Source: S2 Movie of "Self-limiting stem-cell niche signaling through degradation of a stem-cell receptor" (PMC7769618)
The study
At the tip of the adult fly testis, germline stem cells surround the hub, a cluster of somatic niche cells that secrete the ligand Dpp. The authors study what happens to Dpp and its receptor Tkv, and how the range and strength of the signal are set.

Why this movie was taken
It is a FRAP (fluorescence recovery after photobleaching) experiment on a live dissected testis. Dpp-mCherry (greyscale, brighter means more signal) is expressed under a hub driver (updGal4 with Gal80ts, 4 days at 29°C). A region distal to the hub was bleached with a 561 nm laser; the white circle presumably marks it, and the bright cluster at right is presumably the hub. Single confocal view, one frame every 10 s. The printed clock runs 00:00 to 08:10 (apparently min:s), although the caption says 300 s. Whether the first frame is before or after bleaching is not stated. Scale bar 10 µm.

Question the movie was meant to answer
How does Dpp-mCherry signal in a region away from the hub behave over time after it is bleached?

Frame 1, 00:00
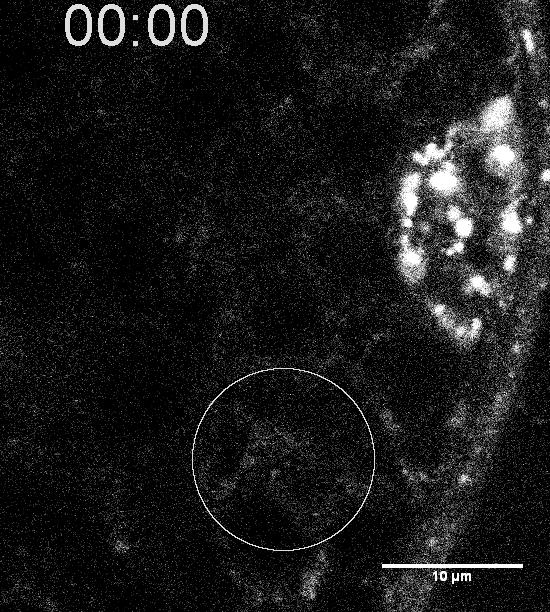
The hub cells are producing Dpp-mCherry and hold most of it. The ligand fills large puncta inside them and patches along the cluster's margin, where hub cells meet their neighbours. The puncta are probably secretory, endocytic or lysosomal compartments; mCherry survives acidic compartments well, so they need not all be ligand on its way out. Gal80ts has confined this expression to the last four days, so tagged ligand beyond the hub has most likely been released from it.

Germline stem cells contact the hub, wrapped by somatic cyst cells. Dpp binds Tkv on the stem cells, leading to phosphorylation of Mad and helping to block differentiation. If Dpp also escapes the niche, receptors farther out could meet it, so its range matters.

Away from the hub, the signal is very weak, tracing thin lines that probably follow spaces or membranes between cells. The stronger band along the testis edge could be ligand held in the sheath or autofluorescence. The circled region, roughly 9 µm from the hub at its nearest edge, still contains a faint mesh, so it is either unbleached or incompletely bleached. Bleaching destroys fluorescence, not Dpp: recovery within minutes would indicate mobile ligand entering from outside, whereas lasting darkness would suggest bound or trapped ligand.

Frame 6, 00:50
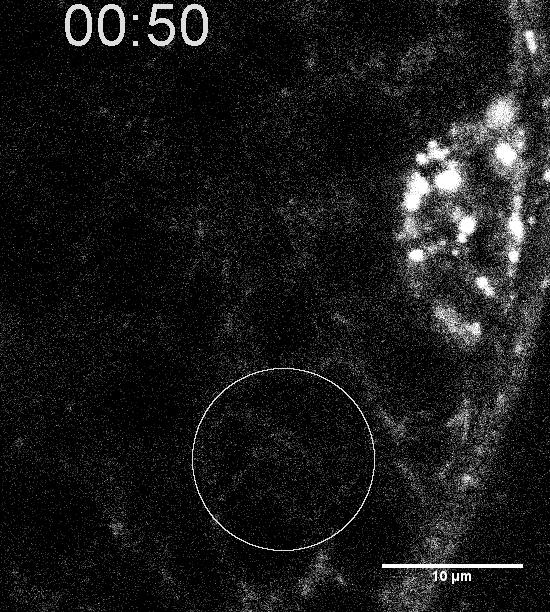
The bleach falls between 00:00 and 00:10: the mesh of Dpp-mCherry in the circled region is lost in that one step, its mean signal dropping by about a third, while lines just outside, around the cells between circle and hub, persist. The first frame is therefore pre-bleach. The tissue shifts slightly in the same step, reshaping patches in the hub, but unbleached areas of the same size beyond the hub show no comparable loss, so focus does not explain it.

Recovery begins at once. By 00:50 the region has regained roughly 10–20% of what it lost, a small but consistent rise that the unbleached areas do not share. Unbleached ligand is probably moving in through the spaces between cells, replacing molecules that were themselves mobile. Freely diffusing protein in open fluid could cross this distance in seconds, so a return spread over tens of seconds suggests winding paths or transient binding to receptors or matrix.

The hub cells keep most of their large puncta, consistent with stable compartments; nothing shows a release event.

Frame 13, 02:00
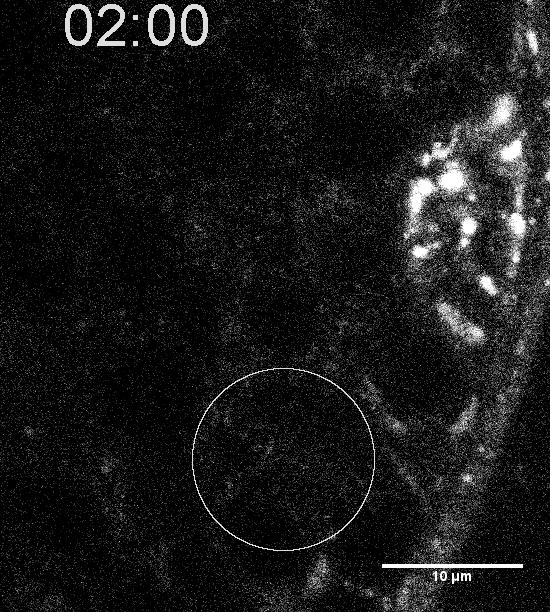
Dpp-mCherry keeps returning to the bleached region. Averaged over the circle, the signal climbs from about 10–20% of the loss at 00:50 to nearly 40% by 02:00, although single frames show only a haze with a few weak strands. Signal in unbleached areas beyond the hub does not rise, so this is unlikely to be a change in focus or detector level. A climb over a minute or more points to mobile ligand whose spread is slowed, probably by narrow spaces between cells or by repeated binding to receptors and matrix.

Outside the circle, ligand still outlines a dark, rounded cell between circle and hub, probably a germline cell. Its borders look crisper by 02:00, probably from slight focus drift, since the hub also shifts a fraction of a micron. The ligand thus seems to lie between cells or on their membranes, a plausible route into the bleached area.

Hub cells keep their largest puncta, while smaller ones between them rearrange from frame to frame. That suggests vesicle traffic, though movement through focus could look similar. The hub's total signal slips to about 85% of its starting level, as bleaching by imaging or drift out of focus would cause.

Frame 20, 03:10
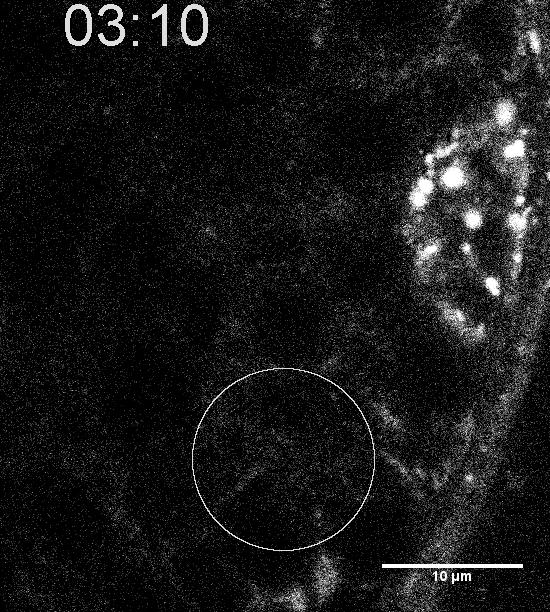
Dpp-mCherry has refilled more than half of what the bleached region lost: the mean over the circle reaches about 55% of the loss by 03:10, still rising from 02:00 but more slowly. The circle's middle lags slightly, at a little under half. The proper comparison is the dim mesh before the bleach, not the hub, and by that measure the mobile share of ligand here is large. From about 02:20 a thin strand crosses the circle and stays in place through 03:10, so part of the returning ligand probably lies along a cell border.

Focus drift can alter individual strands: the germline-like cell's patch on the sheath side fades while a strand just outside the circle sharpens. It explains the overall rise less well, because unbleached areas farther from the hub do not brighten.

Hub cells keep their largest puncta. In the middle of the hub, a small punctum separates gradually from a large neighbour, their spacing growing from about 1 to 2 µm, which fits slow vesicle movement. At 02:50 only, a curved thread about 2.5 µm long extends from the patch on the hub margin nearest the germline-like cell toward the sheath; it could be a tubule, a thin protrusion or a moving vesicle. No punctum is seen leaving the hub.

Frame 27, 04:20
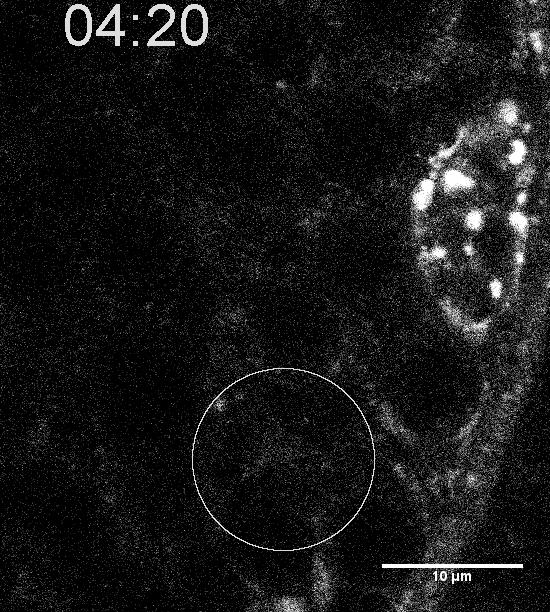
Dpp-mCherry recovery in the bleached region levels off: the circle's mean holds near 55–60% of the loss from 03:10 to 04:20. A mobile pool has apparently exchanged within about three minutes. The remainder could be ligand bound to receptors or matrix, or taken into cells, but bleaching by repeated imaging would also flatten the curve, since the hub itself is down to about 72% of its starting signal. A strand and central haze recur inside the circle, clearest at 03:40 and 04:10. Outside it, the neighbouring strand fades while the germline-like cell's sheath-side border sharpens and the hub's near margin thins to an arc, probably because the tissue shifts through the focal plane.

A small punctum appears just inside the circle's edge by 04:00 and persists through 04:20, shifting by about 1 µm. It could be an endocytic vesicle carrying unbleached, receptor-bound Dpp into the area, or one drifting into focus; its origin is not visible.

In the hub, the spacing of the two separated puncta jumps between about 1.7 and 2.6 µm at 03:20–03:30, then settles near 2 µm, so their net separation has stalled. A large punctum becomes elongated, possibly because a neighbouring compartment has docked or come into focus.

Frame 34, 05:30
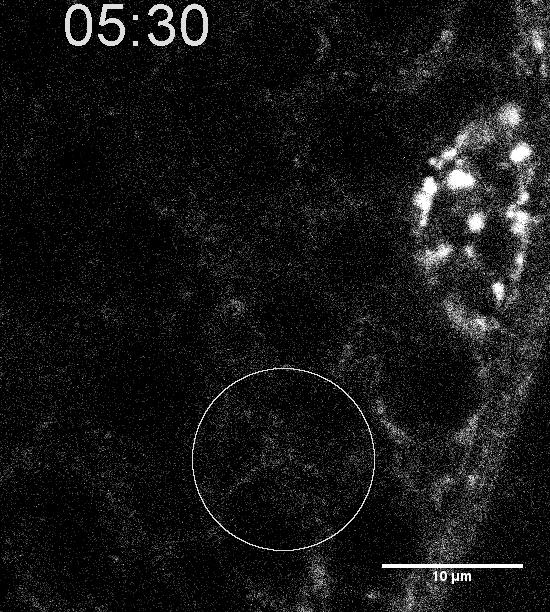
Dpp-mCherry in the bleached region stays on its plateau, at just over half of the pre-bleach loss, with no further net gain between 04:20 and 05:30. Faint strands recur near the circle's centre and along a diagonal, around 04:30–04:40 and again at 05:30, after almost merging with noise at 05:20. Their return to similar places favours real cell borders holding returned ligand. A flat level means that fluorescent ligand entering roughly balances what leaves, is degraded or is bleached by imaging, so it does not by itself show that the rest is immobile. The punctum at the circle's edge is no longer distinct by 05:30.

In the hub, a large patch on the margin facing the testis interior extends a tail of about 1 µm along that margin between 05:00 and 05:10, and keeps it through 05:30. This could be a compartment elongating or ligand redistributing at the interface with a stem cell. However, the hub's lower border blurs as well, so a tilt through focus is possible. The tail stays attached; no release is visible.

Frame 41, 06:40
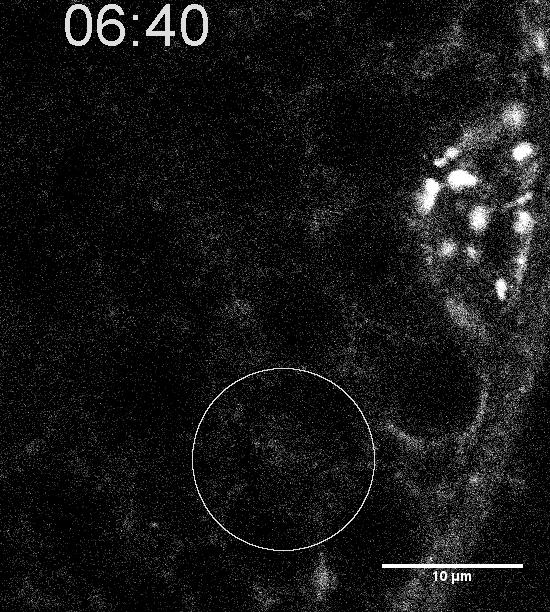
Dpp-mCherry in the bleached region dips slightly, from just over half to about 45% of the loss by 06:40. The hub dims over the same interval, so bleaching by imaging or drifting focus probably outweighs new arrivals for now. Faint strands meet near the circle's centre at 05:30–05:50, as borders would where several cells abut, and blur into haze from 06:00. At 06:00 and 06:10 two small puncta sit near the circle's edge, one close to where a punctum was seen at 04:00–04:20; both are gone by 06:20. They could be endosomes carrying ligand or vesicles crossing the focal plane. Ligand outlines the germline-like cell outside the circle as a more continuous arc, while the hub's nearby margin fades, so the tissue is probably still shifting in focus.

Inside the hub, small compartments are moving fast while most large puncta stay put. A second punctum appears beside the central one at 05:40 and again, brighter, at 06:30. By 06:40 it is gone, and a thin streak of about 2 µm reaches the sheath-side margin. This could be a moving vesicle or a tubule; the frames are too far apart to link them. At 06:20 a small compartment also sits close below the central punctum for a single frame.

The tail on the interior margin shortens and regrows, then is lost by 06:40, so it was not a lasting redistribution.

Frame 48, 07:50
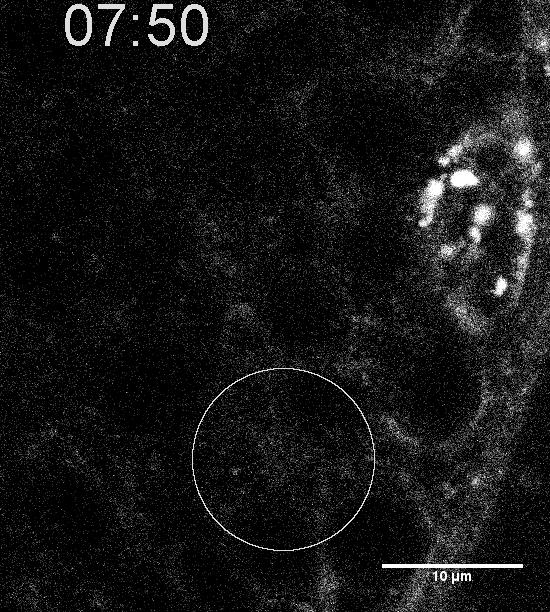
Dpp-mCherry in the bleached region gains again, back to about 60% of the loss by 07:50, most clearly near the circle's centre, where faint strands meet around 07:20 and then soften into a denser haze. The rise occurs while the hub's own signal is falling, so continued slow arrival of ligand is plausible. Changing focus could contribute: the germline-like cell's lower border dims, the hub's outermost punctum blurs, and a border beyond the hub sharpens.

Inside the hub, compartments come close together. A small punctum below the central one lies about 2.5 µm away at 06:40–06:50 and about 1.3 µm away by 07:20, abutting it through 07:50. A dimmer punctum remains or reappears at the former site from 07:20, so the small one may have moved, split, or been replaced in view by another. Docking of endosomes or lysosomes is possible, but fusion is not shown, as both partners remain distinguishable. On the interior margin, a punctum separate at 07:20–07:30 is linked to the large patch by 07:40. The tail seen there before may therefore be repeated contact with a small compartment. The thin streak is gone by 06:50, so it was transient.

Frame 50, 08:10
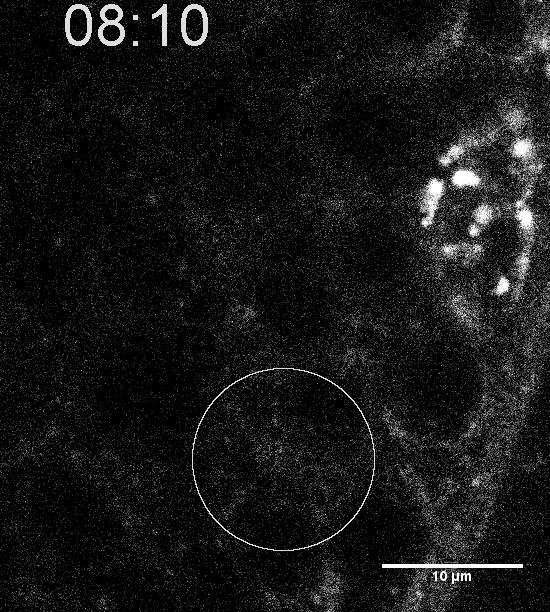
Dpp-mCherry in the bleached region ends the movie at its fullest since the bleach, with about two thirds of the lost signal regained and a haze that is densest near the circle's centre. Most of the gain came in the first three minutes. The ligand here therefore has a substantial mobile pool that exchanges over one to two minutes, presumably replaced by unbleached ligand from around the circle; the frames do not show its route. The missing third could be bound to receptors or matrix, or internalised, but it could also reflect imaging: the hub's signal is down to about 61% of its start, so the true mobile share may be higher. In other work on the testis, Dpp tagged at its own locus recovered only about 20% outside the niche (PMC10850516); overexpression here may leave more ligand unbound.

In the hub, the small punctum still abuts its central neighbour without merging, which fits stable docking. Below them, a compartment and a diffuse patch become linked in a bar nearly 3 µm long by 08:10, perhaps by vesicle contact or a small focus change. No release is visible.

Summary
Hub cells make Dpp-mCherry and keep most of it, in large puncta and margin patches, throughout the movie. Much fainter signal lies beyond them. It outlines a dark, rounded cell next to the hub, probably a germline cell, so some ligand probably sits between cells or on membranes, where Tkv could bind it.

At 00:00 the circled region holds a faint mesh; its mean signal falls by about a third by 00:10, the bleach. Recovery starts at once: nearly 40% of the loss is regained by 02:00 and about 55% by 03:10. It then levels off, dips to about 45% near 06:40, and ends near two thirds. Individual strands come and go, so single frames hide a rise that the average shows clearly.

Within the hub, large puncta mostly persist while smaller ones move. One small punctum comes to abut the central one by 07:20. No release is visible. The hub's total signal falls by about 40%, from imaging bleaching, focus drift or both, and the hub shifts about 1.4 µm, so fine comparisons there are uncertain.

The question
The bleached region recovers substantially within minutes. Without correction, about 60–65% of the lost signal returns, with a time constant of roughly 70 s over the circle and 110 s at its centre. Unbleached areas of the same size farther from the hub show no comparable loss or rise, so focus and detector changes do not explain it. Mobile Dpp-mCherry therefore exists beyond the hub, and unbleached ligand from outside the circle most likely enters; its source and path are not seen. The mobile fraction is less certain than the recovery. Correcting for fading elsewhere gives values from a little over half to essentially complete, depending on the reference, and there is one pre-bleach frame and one testis. Replicates, several pre-bleach frames and a fixed-tissue bleach would settle it.

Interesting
1. Signal borders the germline-like cell even on the side away from the hub (02:00, 04:20, 06:40), while its interior stays dark. Ligand may spread around a stem cell, perhaps along its cyst-cell interface. Confidence is moderate for the pattern and low for the cause. Germline and cyst-cell membrane markers, an untagged control for autofluorescence, and staining for extracellular mCherry would test it.

2. The hub's store seems far less exchangeable than distal ligand. Its large puncta persist for eight minutes here, and in the companion S3 Movie, where the whole hub is bleached, only about 5% of the loss returns in five minutes, mostly in the first. Bleaching the whole hub also removes the nearby unbleached reserve, and surviving puncta may be partly autofluorescent, as reported for the hub (PMC10850516). Much hub signal may be stored or degrading ligand. Confidence is moderate for persistence, low for identity. Bleaching half a hub and co-imaging Rab7, Lamp1 and Golgi markers would test it.

3. Thin threads appear for single frames at the hub margin: one of about 2.5 µm at 02:50 and one of about 2 µm at 06:40. They could be tubules, moving vesicles or, speculatively, ligand on a stem-cell nanotube; such microtubule-based protrusions receive hub-derived Dpp (described in PMC10850516). Confidence is low. Faster volumes with germline-labelled tubulin would test it.

